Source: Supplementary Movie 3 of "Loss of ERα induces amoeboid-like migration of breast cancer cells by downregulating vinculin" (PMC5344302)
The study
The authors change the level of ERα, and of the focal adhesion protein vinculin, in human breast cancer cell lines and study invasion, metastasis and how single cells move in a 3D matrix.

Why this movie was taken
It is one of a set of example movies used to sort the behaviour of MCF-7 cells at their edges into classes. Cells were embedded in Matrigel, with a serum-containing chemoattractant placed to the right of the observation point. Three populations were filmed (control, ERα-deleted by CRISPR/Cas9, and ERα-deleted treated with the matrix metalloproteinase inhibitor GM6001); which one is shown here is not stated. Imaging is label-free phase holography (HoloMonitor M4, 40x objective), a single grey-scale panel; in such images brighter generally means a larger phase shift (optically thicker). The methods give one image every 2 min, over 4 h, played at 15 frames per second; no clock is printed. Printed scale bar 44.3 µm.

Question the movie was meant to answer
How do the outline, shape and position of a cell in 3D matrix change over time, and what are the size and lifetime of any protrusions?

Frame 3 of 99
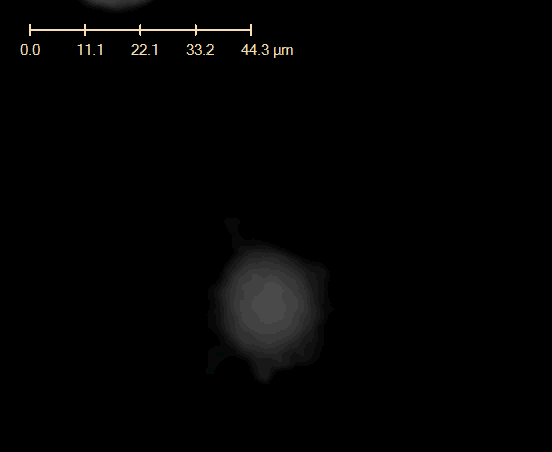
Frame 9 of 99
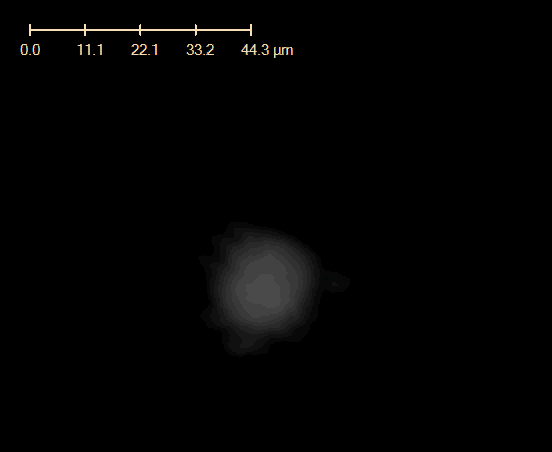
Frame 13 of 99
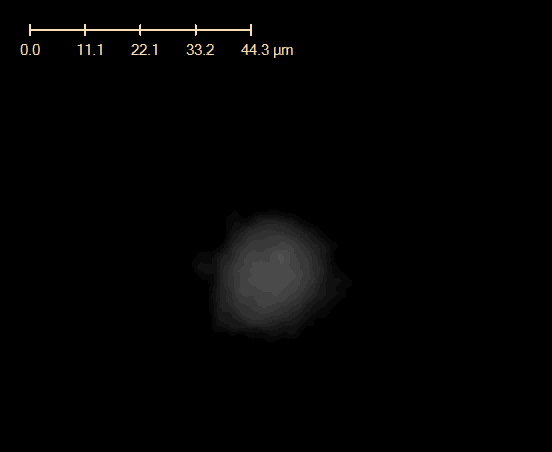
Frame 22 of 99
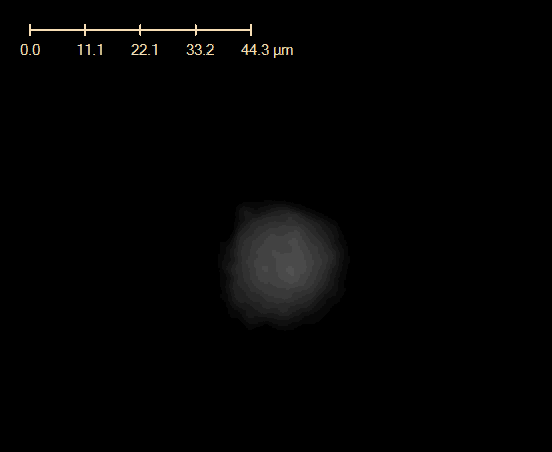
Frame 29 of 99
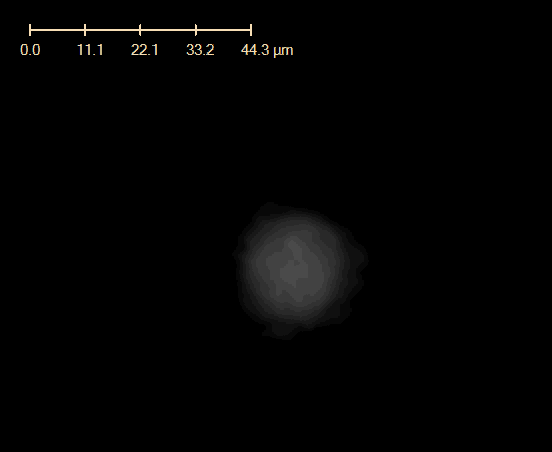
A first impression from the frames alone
The neighbour, if it is one object, may travel past the tracked cell toward the attractant while the tracked cell stays almost in place. Seen: the object re-enters at the upper edge in several images (for example 3, 6, 51, 55, 57, 76, 85, 87), each time further toward the attractant relative to the tracked cell. By eye against the scale bar it starts about 30 µm behind the cell's centre (frames 3-6), is about 6-10 µm behind at frames 51-59, roughly level at 85 and some 7 µm ahead at 87. The relative shift is thus roughly 35 µm in about 2.7 h at the nominal interval. Its distance across the attractant axis changes much less. A uniform stage or gel shift moves both objects equally, so it cannot produce this. Inference: one cell in the same gel may be advancing up the serum gradient while the filmed cell protrudes without advancing. That would be cell-to-cell heterogeneity, and it would show that the neighbour is not a valid fixed drift reference for the attractant axis, as the notes sometimes assumed. Only its lower rim is visible, so different objects, debris or a changing rim shape could mimic travel.

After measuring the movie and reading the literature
Edge object shifts past the filmed cell
In one film, a cell-sized object at the picture edge shifts about 37 micrometres toward the serum side relative to the filmed breast cancer cell, but it is seen ahead in only 2 of 28 sightings and the film cannot tell crawling from uneven movement of the gel.

What cannot be settled comes first. Whether the edge object crawls or is carried needs a third fixed landmark and the uncropped field; neither is available. The film shows a relative shift of one object pair, and its cause is untested.

The filmed MCF-7 cell sits in Matrigel with serum to the right. A second object pokes into the upper edge in 28 frames from frame 3 on, in six bouts. Relative to the filmed cell it goes from 30 µm behind (frames 3-6) to 7 µm ahead (frames 87-88), while the filmed cell moves 5 µm along the axis. Its rim keeps a radius near 10 µm, that of one MCF-7 cell, though any such cell would match. The shift is larger than the object's diameter, so rim reshaping cannot make it. Rigid rotation fits poorly: the distance across the axis should have grown by about 6 µm and at frame 85 had not.

The overtaking is much weaker than the shift. The object is ahead in 2 of 28 sightings, both just after the filmed cell jolted, including 3 µm backward. Over 12 sightings from frame 58 to 78 the object falls back at 0.13 µm/min, after gaining at 0.25 µm/min over 12 sightings from frame 6 to 60. The remaining gain between frames 6 and 78 is about 22 µm.

Uneven movement of the gel is a nearly equal rival. From frame 1 to 3 both objects jump right together, by about 17.5 and 8.9 µm. Crawling is an unlikely cause, and it shows that shared movement can be unequal for the two. Shear along x would also leave the distance across the axis constant, as seen. I put crawling at 0.45 and passive movement at 0.42.

No other movie of the five opened shows overtaking. In Movie 5 an edge object gains about 7 µm by the averaged ends, with a peak near 43 µm ahead and reversals; in Movie 2 there is no trend. Movies 1, 4 and 8 have no followable neighbour. None states its population.

The passages read do not mention the neighbour. The paper plots widely spread single-cell speeds and tracks of about 50 µm to the right, so a mover beside a non-mover would be ordinary; mixed motility is known in another breast cancer line. What remains is a caution for this movie: the neighbour is not a fixed drift reference along the attractant axis. With no drift correction found in the passages read, shared field motion is worth checking in the uncropped data.

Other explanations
1. Uneven passive movement (gel shear or strain, or objects at different depths), about 0.42. For: from frame 1 to 3, at one threshold, the object jumps right by about 17.5 µm and the tracked cell by 8.9 µm within two nominal intervals, too fast and too simultaneous for crawling, and unequal; further jolts at 84-88 and 94-98; x steps of the two weakly correlated (rho 0.56, n = 20); an x shift with little across-axis change is what simple shear gives. Four of five published ERα-deleted tracks nearly coincide, a hint only. Against: the gain is gradual between jolts; y steps are not positively correlated (rho -0.39, p 0.085), though the field edge biases this.
2. Different cells or debris at different times, about 0.11. Rim radius and ordered positions speak against it; any MCF-7 cell would have such a radius, and the gaps keep it alive.
3. Rigid rotation, about 0.02. It predicts 76.4 µm across the axis at frame 85; measured 68.6; translation predicts 70.2. At frame 87 the measured 72.1 µm lies between the two (rotation 76.0). Best-fit turns of the tracked cell's outline were within 6° from frame 42 on, but 9, -15 and 12° earlier with poor fits, a weak test.
4. Rim reshaping alone: explains back-and-forth steps of 2-3 µm (frames 57-59), not 37 µm.
5. Uniform stage drift: cannot cause a relative shift.

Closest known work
Nearest: PMC5344302 (the source; opened), same cells and assay, widely spread single-cell speeds; differs in not comparing two cells in one field. PMC4343191 (opened): live MDA-MB-231 cells form at least two migratory populations linked to Smad3 activity; different line and signal. PMC6476516 (opened): MDA-MB-231 in 3D collagen under a TGF-β gradient, broad spread of direction between cells. PMC7477226 (opened): HoloMonitor single-cell tracking in Matrigel; no neighbour-overtaking case in the passages read. PMC13282655 (not opened; search abstract): migratory and non-migratory subpopulations in 3D. What is left as new: only this one pair in one field, with cause unknown.

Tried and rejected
Rotation by pair geometry and by the tracked cell's outline: not supported. Rim-shape bias, by chord curvature and deep sightings: trend remains. Shared frame-to-frame motion: x weakly correlated, y not. Dim objects of frames 1-2 as further references: not displayed after frame 2. The automatic edge pick for frames 1-2 took dim background on the right; corrected in checks. My earlier draft confused Movies 2 and 4 (folder other4 is Movie 2, other6 is Movie 4); corrected here. Frames with the edge object touching the left border or deeper than 25 px were left out of the other-movie counts. Searches on passive gel movement found no close paper.

